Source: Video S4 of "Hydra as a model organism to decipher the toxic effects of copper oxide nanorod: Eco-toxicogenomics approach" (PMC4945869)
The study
The authors expose the freshwater polyp Hydra magnipapillata, strain 105, to copper oxide nanorods in the culture medium and examine the animals at whole-body, cellular and molecular levels. A polyp has a tubular body column, a mouth region (hypostome) ringed by tentacles, and a basal disc for attachment.

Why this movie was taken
It belongs to a set of four feeding-assay films in which unexposed or exposed polyps are offered live Artemia nauplii or reduced glutathione (GSH), a chemical reported to mimic prey as a feeding stimulus. By its number, this should be the film of polyps exposed to 2.5 µM nanorods for 24 h and then given GSH (10 mM in the methods). No label in the frames confirms this; the unexposed GSH control would be laid out alike. It is a single view of two whole polyps through a stereo-zoom dissecting microscope, with no fluorescent marker; colours are not reporters. Frame interval, duration, scale and the moment of GSH addition are not given.

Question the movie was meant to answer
How, if at all, do the tentacles, mouth and body of nanorod-exposed polyps behave when GSH is in the medium?

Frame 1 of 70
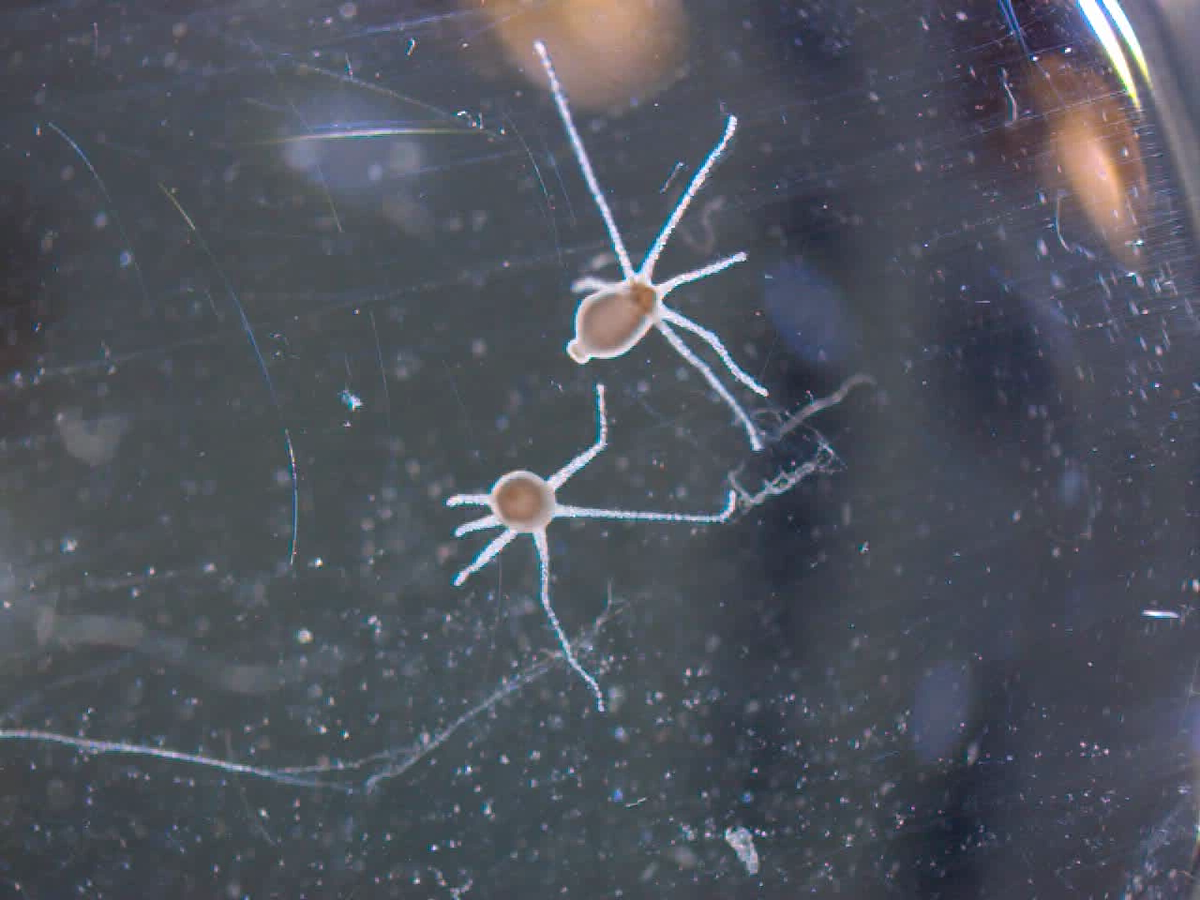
Each polyp is a two-layered epithelial tube around a gut cavity, and its epithelial cells are also its muscle. In Hydra generally, ectodermal cells carry lengthwise contractile fibres and endodermal cells carry circular ones, all coordinated by a diffuse nerve net. Tentacle battery cells house the stinging nematocytes, whose clusters probably give these tentacles their beaded texture. Prey pierced by nematocysts leaks glutathione; sensing it normally makes the tentacles writhe and curl toward the hypostome while the mouth opens. Adding GSH without prey bypasses capture, so it tests chemoreception, nerve conduction and contraction, any of which copper might impair.

At present neither polyp shows a feeding posture. Most tentacles radiate outward, several longer than the body and two or three in each animal much shorter, and none is folded over the mouth. The bends along some tentacles, including a hooked tip, could be ordinary searching or contact with nearby debris. One polyp lies side-on, its column drawn into a short oval between the tentacle ring and a knob-like basal end; the other is seen roughly end-on, so its column length and mouth cannot be judged. The short column could reflect spontaneous contraction, handling or toxicity. One frame cannot separate these, nor show whether GSH is already present.

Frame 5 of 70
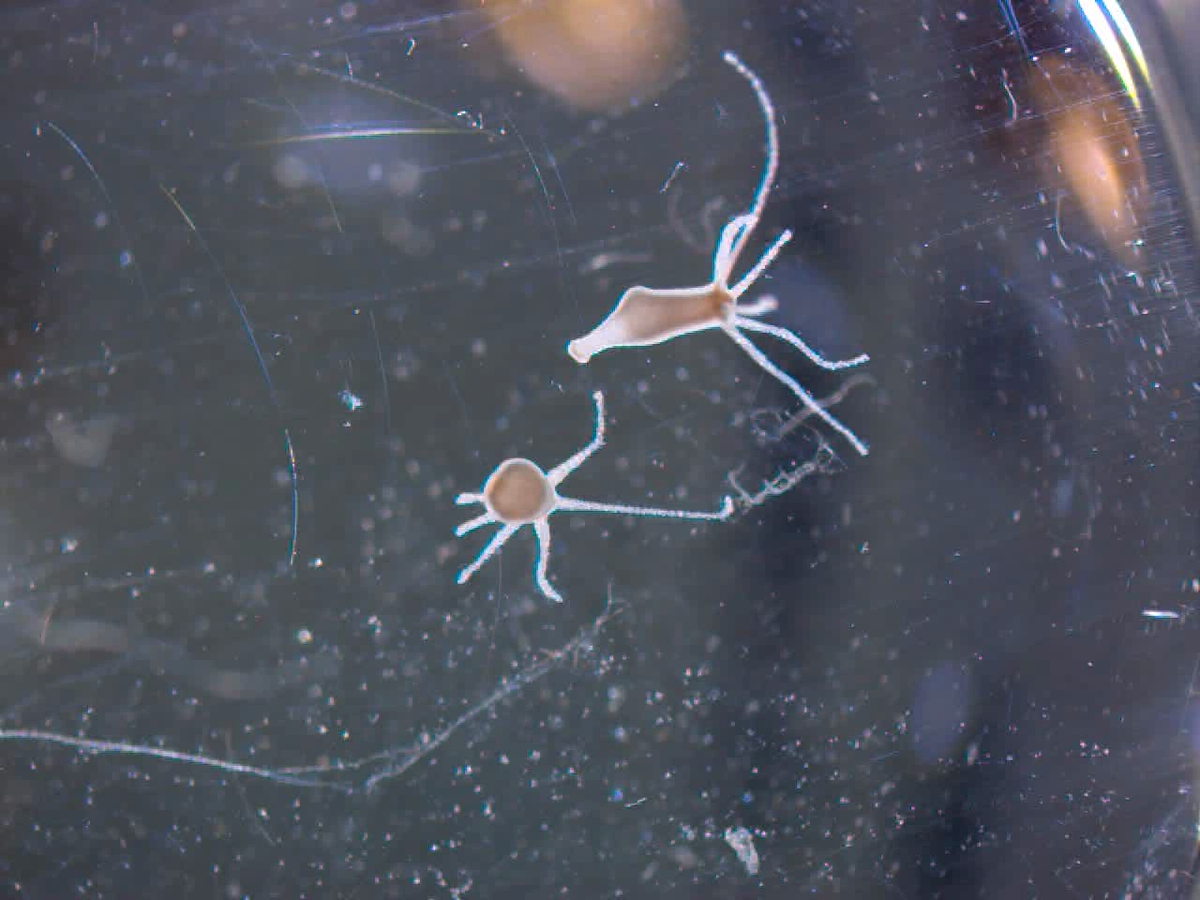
The side-on polyp is extending its column, which has lengthened by more than half and narrowed over this interval, exposing a pale, slender stalk above the foot. Its basal end stays in place while the head swings through an arc, so the animal is probably anchored by its basal disc and moving actively rather than drifting. Such extension probably comes from relaxation of the lengthwise ectodermal fibres while circular endodermal fibres squeeze the fluid-filled gut; bending needs unequal tension around the column. The earlier short oval was therefore a reversible contraction, not a fixed deformity, though this does not exclude subtler copper effects.

Tentacles act individually. In this polyp some bend or loop close to the crown, while others stay extended. In the end-on polyp, one tentacle steadily shortens by more than half as its longest neighbour barely changes, implying local contraction. These could be early GSH responses or spontaneous activity: no coordinated folding over the mouth has appeared, and mouth opening cannot be resolved.

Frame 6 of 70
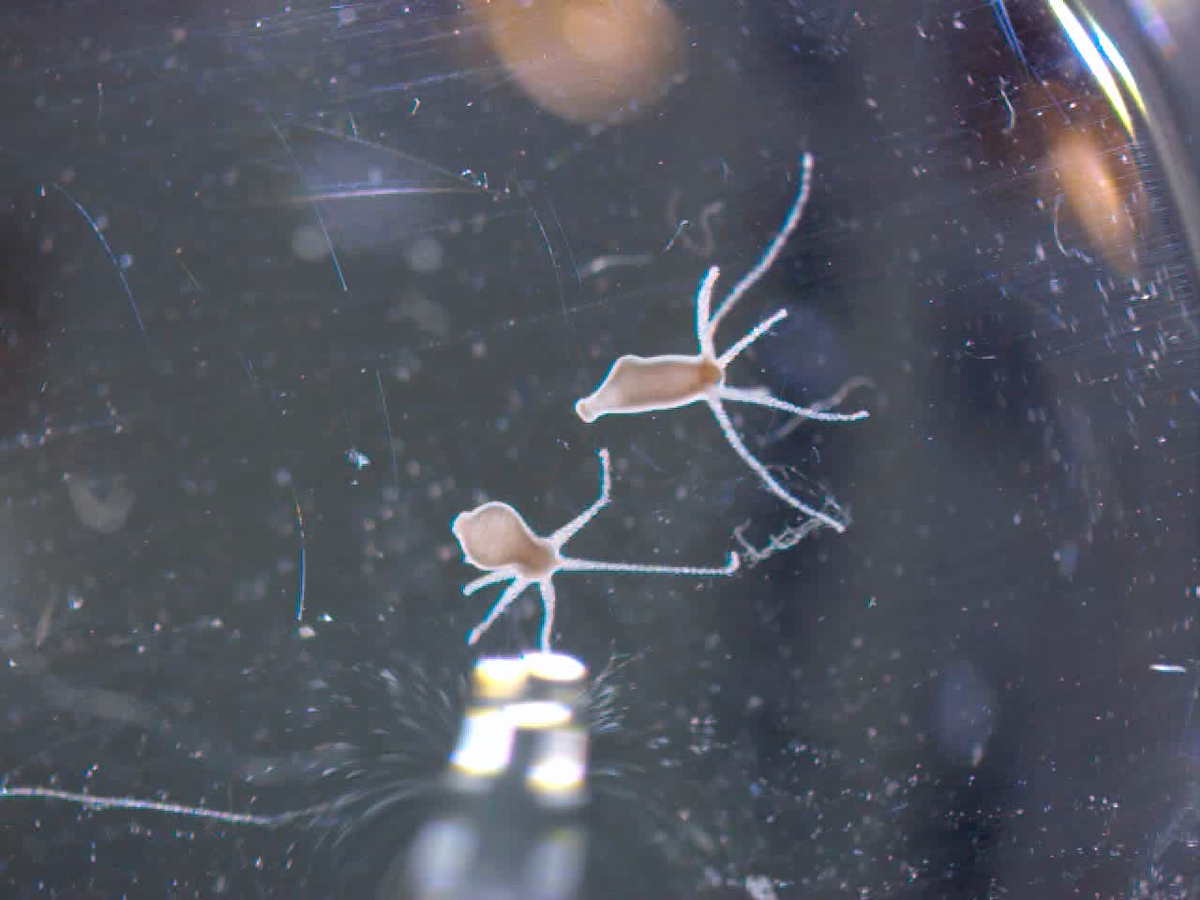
A pipette tip has come in beside the formerly end-on polyp, and particles streak around its opening, so fluid is being moved, probably to deliver the GSH. If so, the earlier tentacle and column movements were probably spontaneous baseline activity rather than early GSH responses.

The nearby polyp now lies side-on, showing a swollen column that narrows toward the tentacle crown. Its crown and long, hook-tipped tentacle keep their place relative to neighbouring debris while the aboral end has swung out. The pipette's current probably tipped it passively, with the foot free or only weakly attached, though active bending is possible. The other polyp's foot moves with the whole field, which fits firm anchorage; its column shortens slightly and a looped tentacle near its crown opens outward.

Neither animal contracts into a ball despite the disturbance, and neither folds its tentacles over the mouth. Any GSH may only just be reaching them, so this is not yet evidence of impaired chemoreception.

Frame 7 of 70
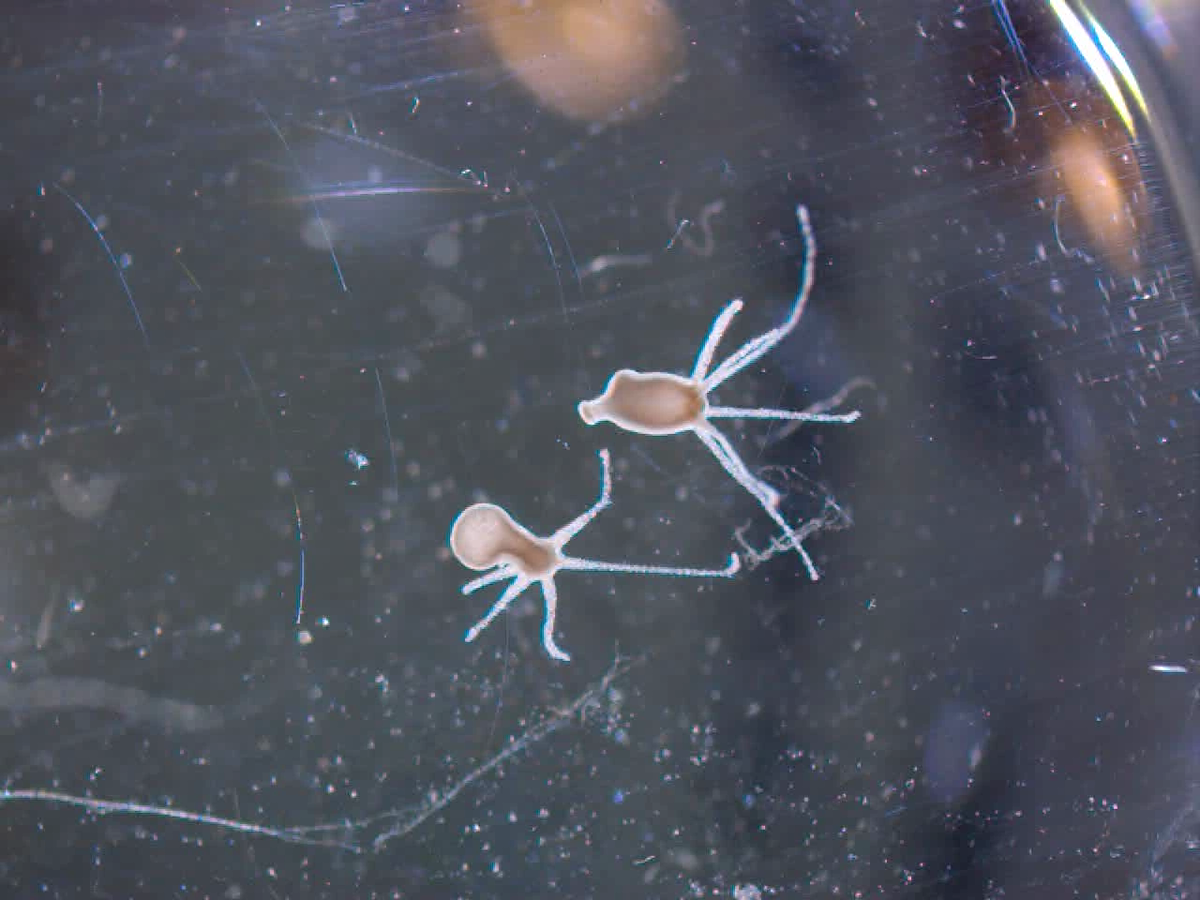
The more extended polyp is shortening its column again. The crown draws toward the foot, which stays in place, while the trunk widens and a narrow stalk stands out above the basal disc. Shortening with widening fits contraction of the lengthwise ectodermal fibres around a roughly constant volume of gut fluid. Its tentacles swing with the crown and regroup, one short tentacle now lying alongside a longer one, but all still point outward.

In the other polyp, the aboral half has become a rounded, paler bulb joined to a narrower, bent oral half, and the pointed foot end is no longer visible. Fluid may have shifted aborally, or this end may have tilted along the line of view. Its tentacles barely move, and the one nearest the withdrawn pipette is still extended, with a bent tip.

The contraction could be a response to disturbance or a spontaneous cycle. Neither animal shows the coordinated inward curling expected of GSH feeding, but too little time may have passed since any delivery to call it a failure.

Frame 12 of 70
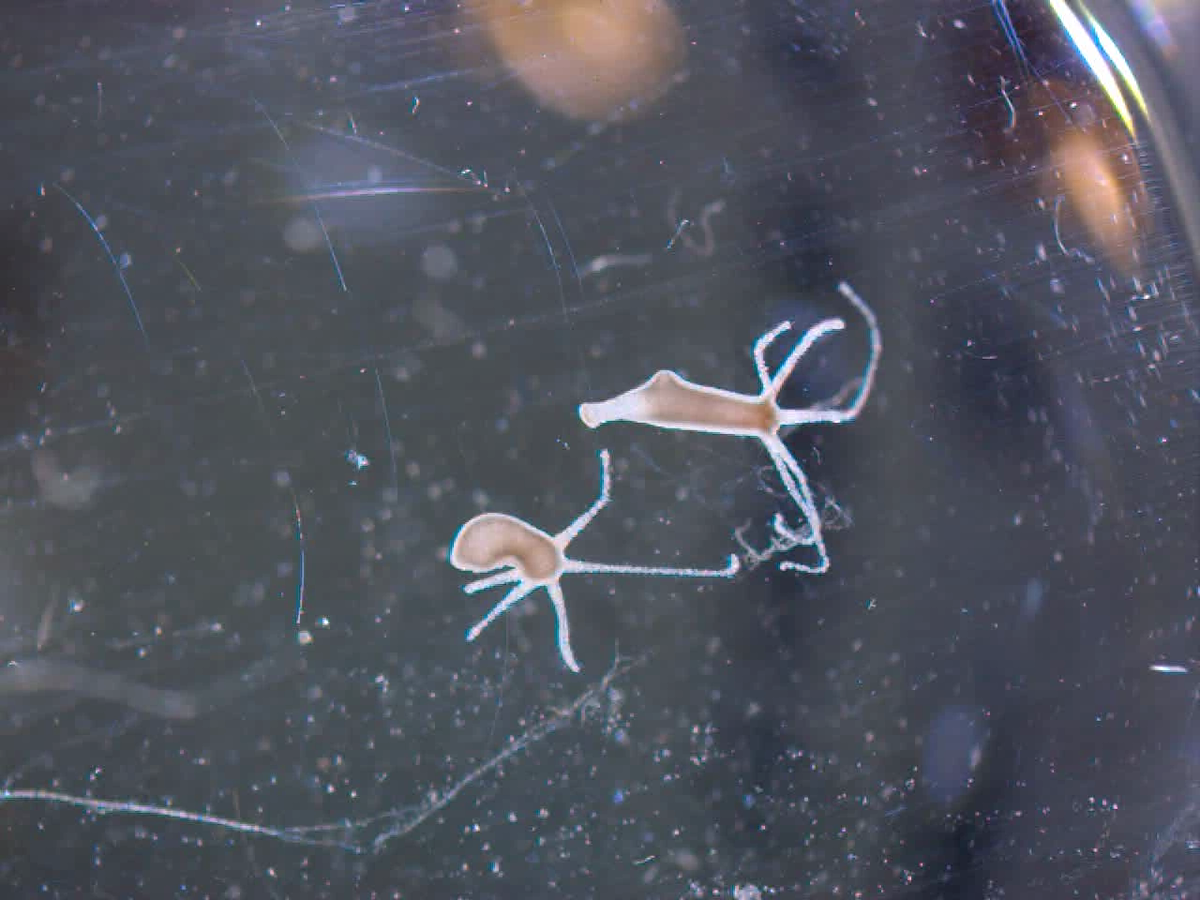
The anchored polyp reverses its last contraction: its foot stays put while the column lengthens by about half and thins, mostly early in the interval. Neuromuscular control of the column therefore still works in both directions. Its tentacles become more active. The longest folds back on itself, then reopens into a wide arc, while two on the opposite side hook near their tips beside the debris. These bends are asynchronous and none reaches the mouth, so they could be a weak or early GSH response, searching, or contact with debris.

A bulge at the trunk–stalk junction persists through shortening and extension. That is where Hydra normally buds, so it may be an early bud, though a local fold is possible.

The other polyp first arches sharply just below its crown, the oral half narrowing and darkening as the aboral half swells, then eases into a bent column of more even width. One-sided lengthwise contraction near the crown, then relaxation, would do this and push gut fluid aborally and back. The pointed aboral end reappears as soon as the column arches, so tilt probably hid it earlier. Its tentacles hardly move, apart from one straightening, so the column is active while most of the crown rests.

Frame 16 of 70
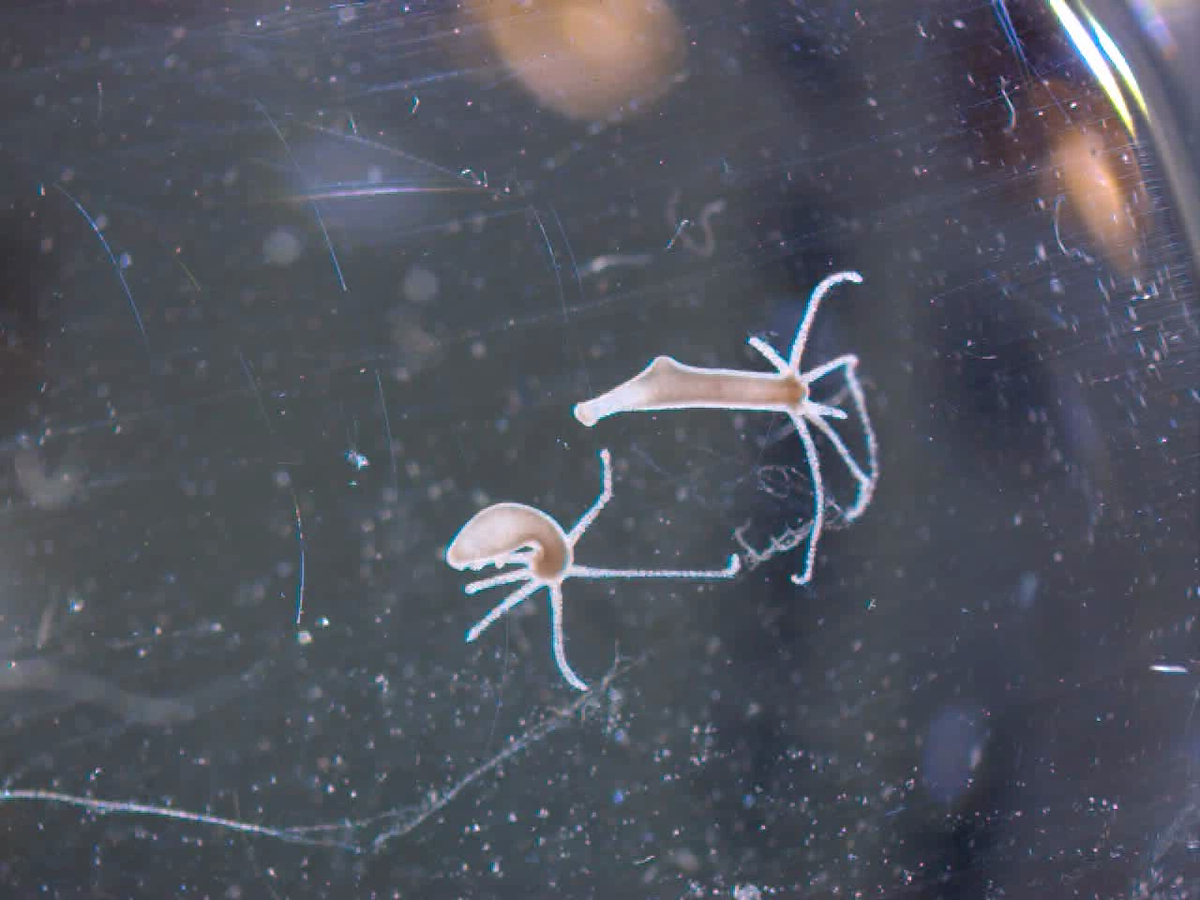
The polyp whose tentacles had been nearly still is now actively reshaping its column. Its aboral half swells and pales while the oral half narrows, darkens and bends sharply beneath a stationary crown. Contraction around the oral half is probably pushing gut fluid aborally, with stronger lengthwise shortening on the inner side of the bend. Because the pointed end stays visible this time, fluid redistribution deserves more weight than my earlier preference for tilt. Small bumps on the concave side could be buckled ectoderm or a tentacle lying against it. The tentacles remain extended, one lengthening slightly, so their stillness does not reflect whole-body inactivity.

The anchored polyp lengthens and thins modestly, and its bulge persists. Its longest tentacle sweeps across the crown and ends kinked beside the debris, a short one retracts, and a hooked one straightens. Such opposing movements show independent tentacle control, but not the coordinated inward curling expected of GSH feeding. Whether this reflects copper impairment, weak stimulation or ordinary searching remains unresolved.

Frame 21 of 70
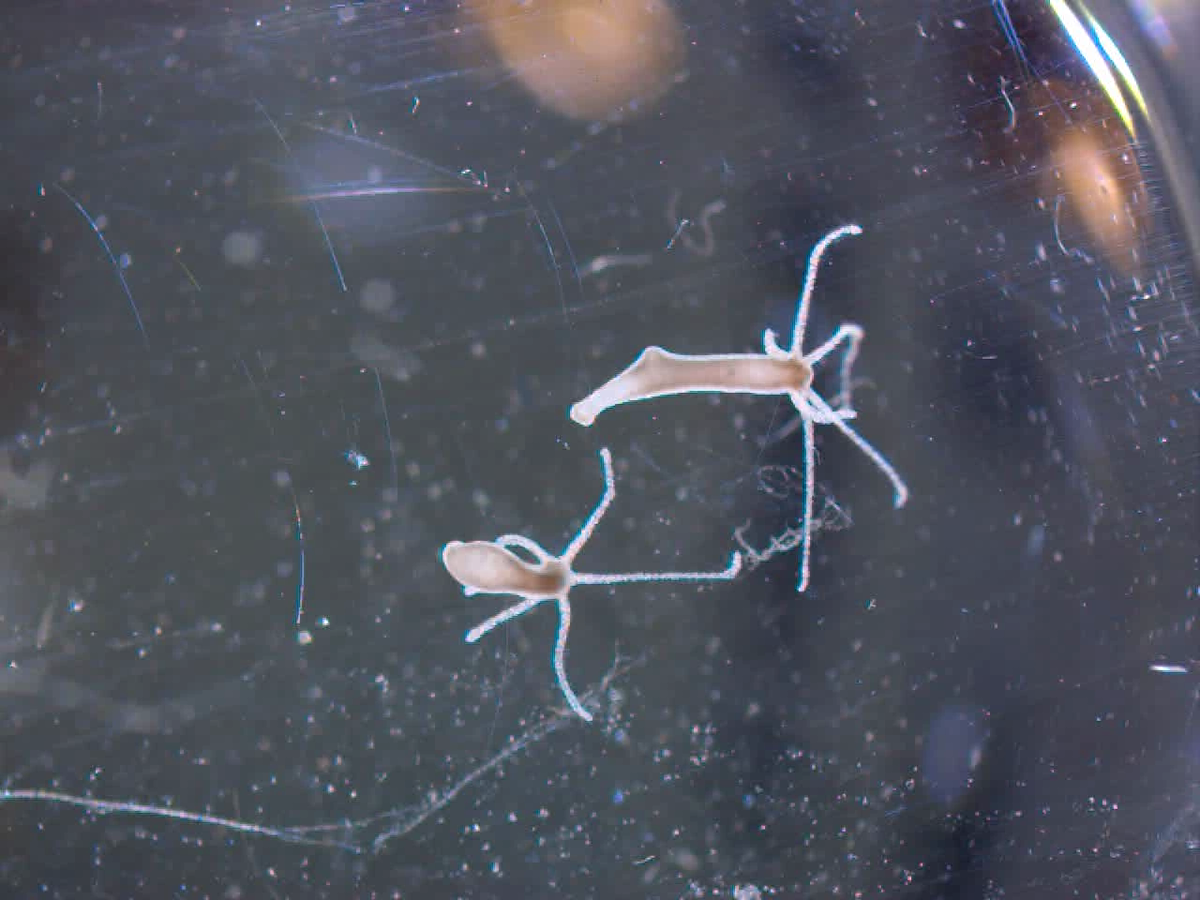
The formerly bent polyp releases its bend: the column swings quickly under a nearly stationary crown and settles into a short, straight spindle, still dark orally and pale aborally. Lengthwise fibres on the inner side of the bend have probably relaxed, although overall contraction or tilt may contribute to the shorter profile. A tentacle loop now shows along the side the column swung away from, so the earlier bumps were more likely a partly covered tentacle than buckled ectoderm. Its other visible tentacles remain largely extended.

In the anchored polyp, the column barely changes while the tentacles diverge. The longest pulls clear of the debris, then shortens and doubles back near the crown; a short one curls at its base. Meanwhile two opposite tentacles lengthen, one losing its tip hook. This could be the start of a GSH response, but simultaneous bending and extension equally fit searching. Coordinated folding over the mouth is still absent, and mouth opening is unresolved.

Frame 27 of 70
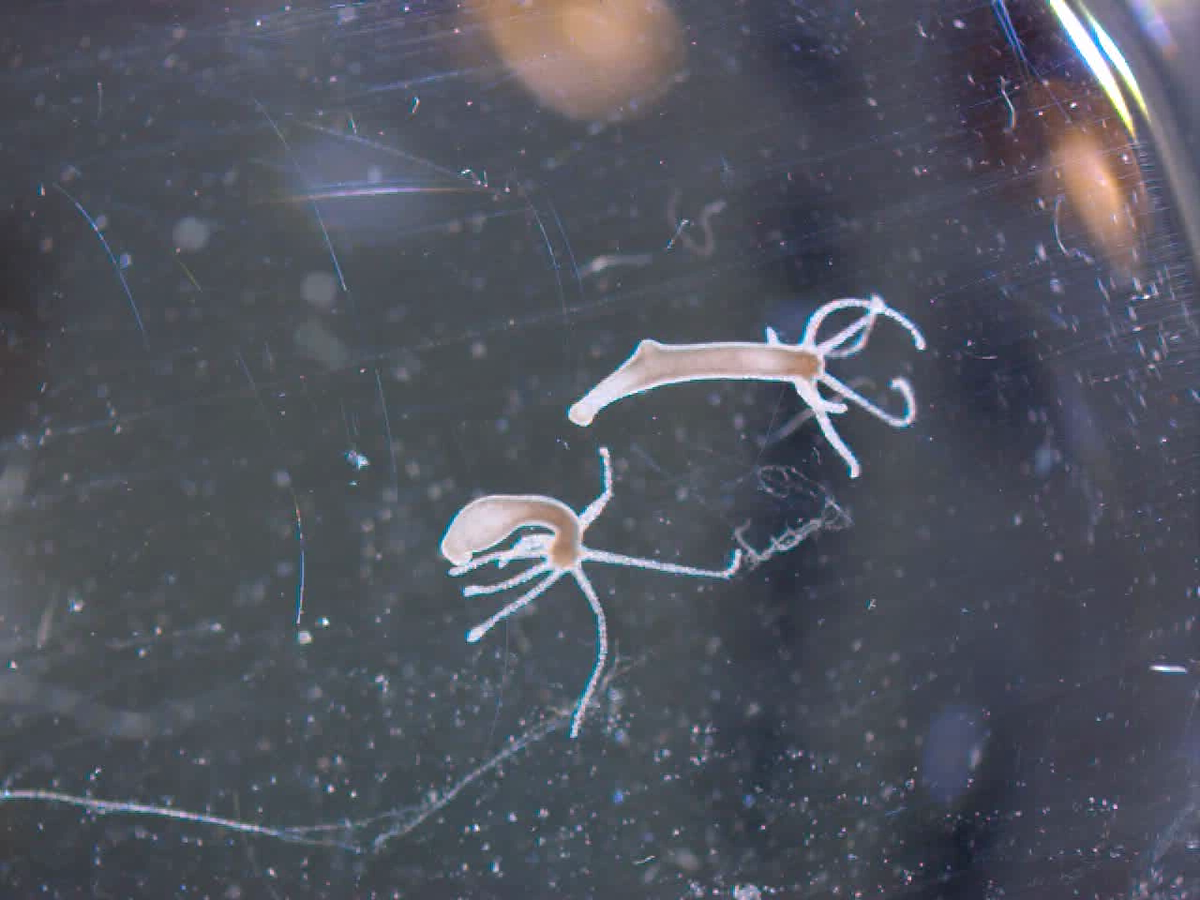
The anchored polyp now moves its tentacles more vigorously while its column barely changes, so the activity is concentrated in the crown. A folded tentacle sweeps around beside the mouth region. The long one toward the debris shortens sharply within one frame step, then partly re-extends, and the long one opposite shortens later and arches across the crown. Another ends hooked. Local contraction and relaxation in each tentacle probably drive this. It is the most writhing-like behaviour so far and could be a GSH response, but the bends remain staggered and tips reopen outward rather than settling over the mouth, so vigorous searching also fits.

The other polyp's column swings back, then arches strongly near the crown. Its profile lengthens while crown and aboral end hold nearly the same positions, suggesting extension between two held ends, perhaps with one-sided contraction. That weakens my earlier emphasis on inner-side contraction alone. The previously looped tentacle now probably lies among those on the concave side, while the one touching the debris hardly moves.

